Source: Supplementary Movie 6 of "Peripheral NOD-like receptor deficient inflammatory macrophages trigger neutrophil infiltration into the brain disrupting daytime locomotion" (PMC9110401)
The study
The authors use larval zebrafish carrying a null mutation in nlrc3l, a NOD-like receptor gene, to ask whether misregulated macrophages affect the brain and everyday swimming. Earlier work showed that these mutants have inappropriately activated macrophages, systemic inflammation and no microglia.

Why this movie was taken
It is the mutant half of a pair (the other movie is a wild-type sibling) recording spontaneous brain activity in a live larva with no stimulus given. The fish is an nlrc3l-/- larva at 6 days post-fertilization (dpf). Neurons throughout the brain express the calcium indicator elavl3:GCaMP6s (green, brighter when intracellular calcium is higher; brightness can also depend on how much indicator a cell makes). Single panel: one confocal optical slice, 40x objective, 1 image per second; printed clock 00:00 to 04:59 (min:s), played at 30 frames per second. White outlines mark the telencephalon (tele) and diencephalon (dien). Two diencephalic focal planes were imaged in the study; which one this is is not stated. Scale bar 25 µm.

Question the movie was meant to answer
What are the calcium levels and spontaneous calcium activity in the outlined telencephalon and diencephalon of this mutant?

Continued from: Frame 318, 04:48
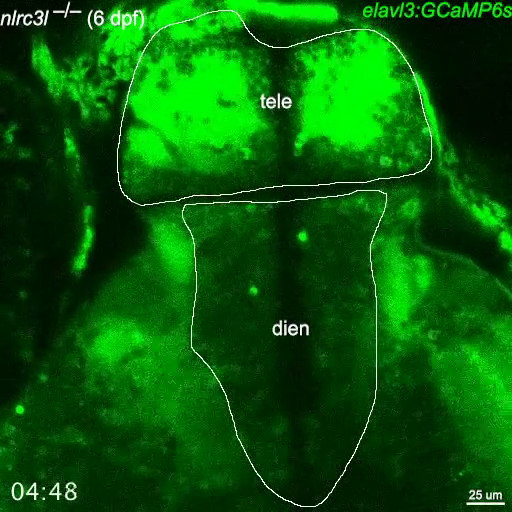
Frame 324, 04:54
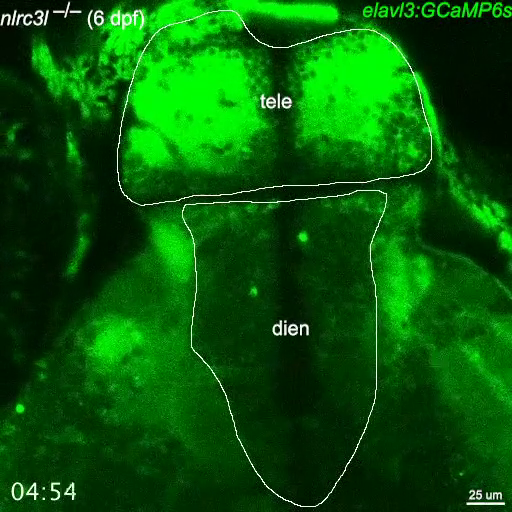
The shared surge is ending in one lobe but persisting in the other, so a common start again gives way to separate decay. In the lobe with the midline cells, medial and caudal neuropil stays bright until about 04:50, then fades through 04:53-04:54 while the rostral-lateral core remains intense, as expected if synaptic drive weakens locally and calcium is cleared. The opposite lobe stays bright through 04:54, although saturation could mask a modest fall.

The midline cells follow their lobe's neuropil. The caudal one keeps its ring through 04:51, weakens at 04:52 and is gone by 04:53; its rostral neighbour fades more gradually. The cell at the other lobe's caudal-medial edge also disappears, even though its neuropil remains high. Among the caudal-lateral neurons, the ring prominent at 04:48-04:50 fades while spots farther laterally stay lit. Tissue outside the brain changes too, so a focal shift may hasten these cells' disappearance.

The diencephalon's weak diffuse rise is largest at 04:49 and is fading by 04:54, sooner in the half on the side of the midline cells, so it follows the same broad time course as the surge. Its two bright cells persist, the more caudal one slightly fainter, possibly from the same shift.

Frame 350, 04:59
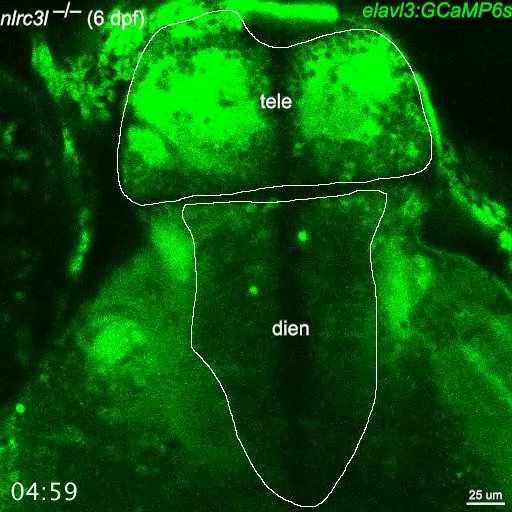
Synaptic drive is now weakening in both telencephalic lobes. The opposite lobe, still bright at 04:54, loses calcium caudally by 04:58-04:59, completing its delayed decay from the 04:48 surge. In the lobe with the midline cells, medial and caudal neuropil dims further around an intense rostral-lateral core. The caudal midline cell begins to glow again at 04:58-04:59, this time with its neuropil low. Along that lobe's caudal edge, two adjoining cells become visible, as does a ring-shaped cell beside the diencephalon's rostral corner. These could be firing, but tissue outlines shift too, so focus may contribute.

The diencephalon has returned almost to its earlier level. Over five minutes, this mutant's telencephalon kept high GCaMP6s signal and repeated surges, largely shared by the two lobes medially but often ending separately. The diencephalon stayed dim, with one clear local transient at 02:43 and weak diffuse rises near 04:30 and 04:48 in this plane. Because brightness also depends on indicator abundance and depth, and the telencephalic cores saturate, only comparison with wild-type siblings can show whether nlrc3l loss, and the inflammation it causes, alters either pattern.

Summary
Forebrain neurons admit calcium when they fire or receive synaptic input. GCaMP6s reports the rise, then pumps and exchangers clear it. In this mutant, both telencephalic lobes kept strongly bright neuropil cores throughout, with repeated swells and declines on top. Shared rises came around 00:31, 01:02, 02:07, 03:12-03:22, 03:29-03:33, 04:06, 04:22, 04:28 and, most abruptly, 04:48, probably from common synaptic drive. Medial neuropil in the two lobes rose and fell closely together (correlation about 0.75), but the caudal parts and the decays often differed: after 04:48, one lobe was fading by 04:53-04:54, the other not until 04:58-04:59.

Individual neurons fired over this background. Two adjacent cells beside the midline burst for a few seconds at a time: the rostral one at 00:06, 02:07 and 04:48, the caudal one at 01:05, 01:28, 01:41, 02:44, 03:53 and 04:48. Most bursts came when neuropil was bright, though other surges left them dark. Caudal-edge cells of both lobes fired together at 03:28-03:31. Caudal-lateral neurons fired in turn, with no consistent relation to their lobe's neuropil. The diencephalon stayed dim, but cells on one side brightened briefly at 02:43. The brain drifted slowly, about 4 µm in five minutes, so some faint single-cell changes are uncertain.

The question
The movie answers partly. Telencephalic signal is high and active: the neuropil is bright at 00:00, 01:02, 04:22 and 04:48, and lower at 00:53, 03:10 and 04:59. The changes reverse, and the average level is about the same at the start and end, so they are not bleaching. Diencephalic signal is low and nearly quiet. Its clearest event is a one-sided rise of about a quarter locally (7% over the whole region) at 02:43. Weaker diffuse rises came near 04:30 (5%) and 04:48 (8%), the last in step with the telencephalon. Two cells stay steadily bright.

In the wild-type sibling's movie, the diencephalon brightens across both sides by roughly 65% at 02:00, 50% at 02:50 and 20% at 04:31, measured the same way. Its telencephalon is also bright and fluctuating, but less of it saturates. The mutant recording is therefore quieter in the diencephalon, not lower in the telencephalon. This is one fish of each kind; indicator abundance, depth, exact plane and display settings could differ, so absolute calcium and the effect of nlrc3l loss need several siblings.

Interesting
1. The lobes surge together medially but often decay separately. They may share a trigger but sustain activity locally. I am confident of the pattern, less so of the cause. Unsaturated, faster volumetric imaging with cross-correlation, then cutting the anterior commissure, would test it.

2. The mutant diencephalon produced only one local event and weak diffuse rises, where the sibling produced large bilateral bursts. Inflammation or missing microglia could dampen these circuits, but such bursts are rare in either fish and could be missed in five minutes. Longer recordings of both diencephalic planes in many siblings, with macrophage-specific rescue, would test it.

3. Two compact diencephalic cells, and a similar one outside the outlines, stay bright for five minutes without visible dark nuclei. In injured mouse brain slices, neurons with indicator-filled nuclei accompany cell death [PMC11232372]. However, the wild-type sibling has a similar steady spot in its diencephalon, which argues against a mark specific to fish without microglia. Autofluorescent or high-expressing cells are equally possible. A death marker, a nuclear marker and an indicator-free control would help.

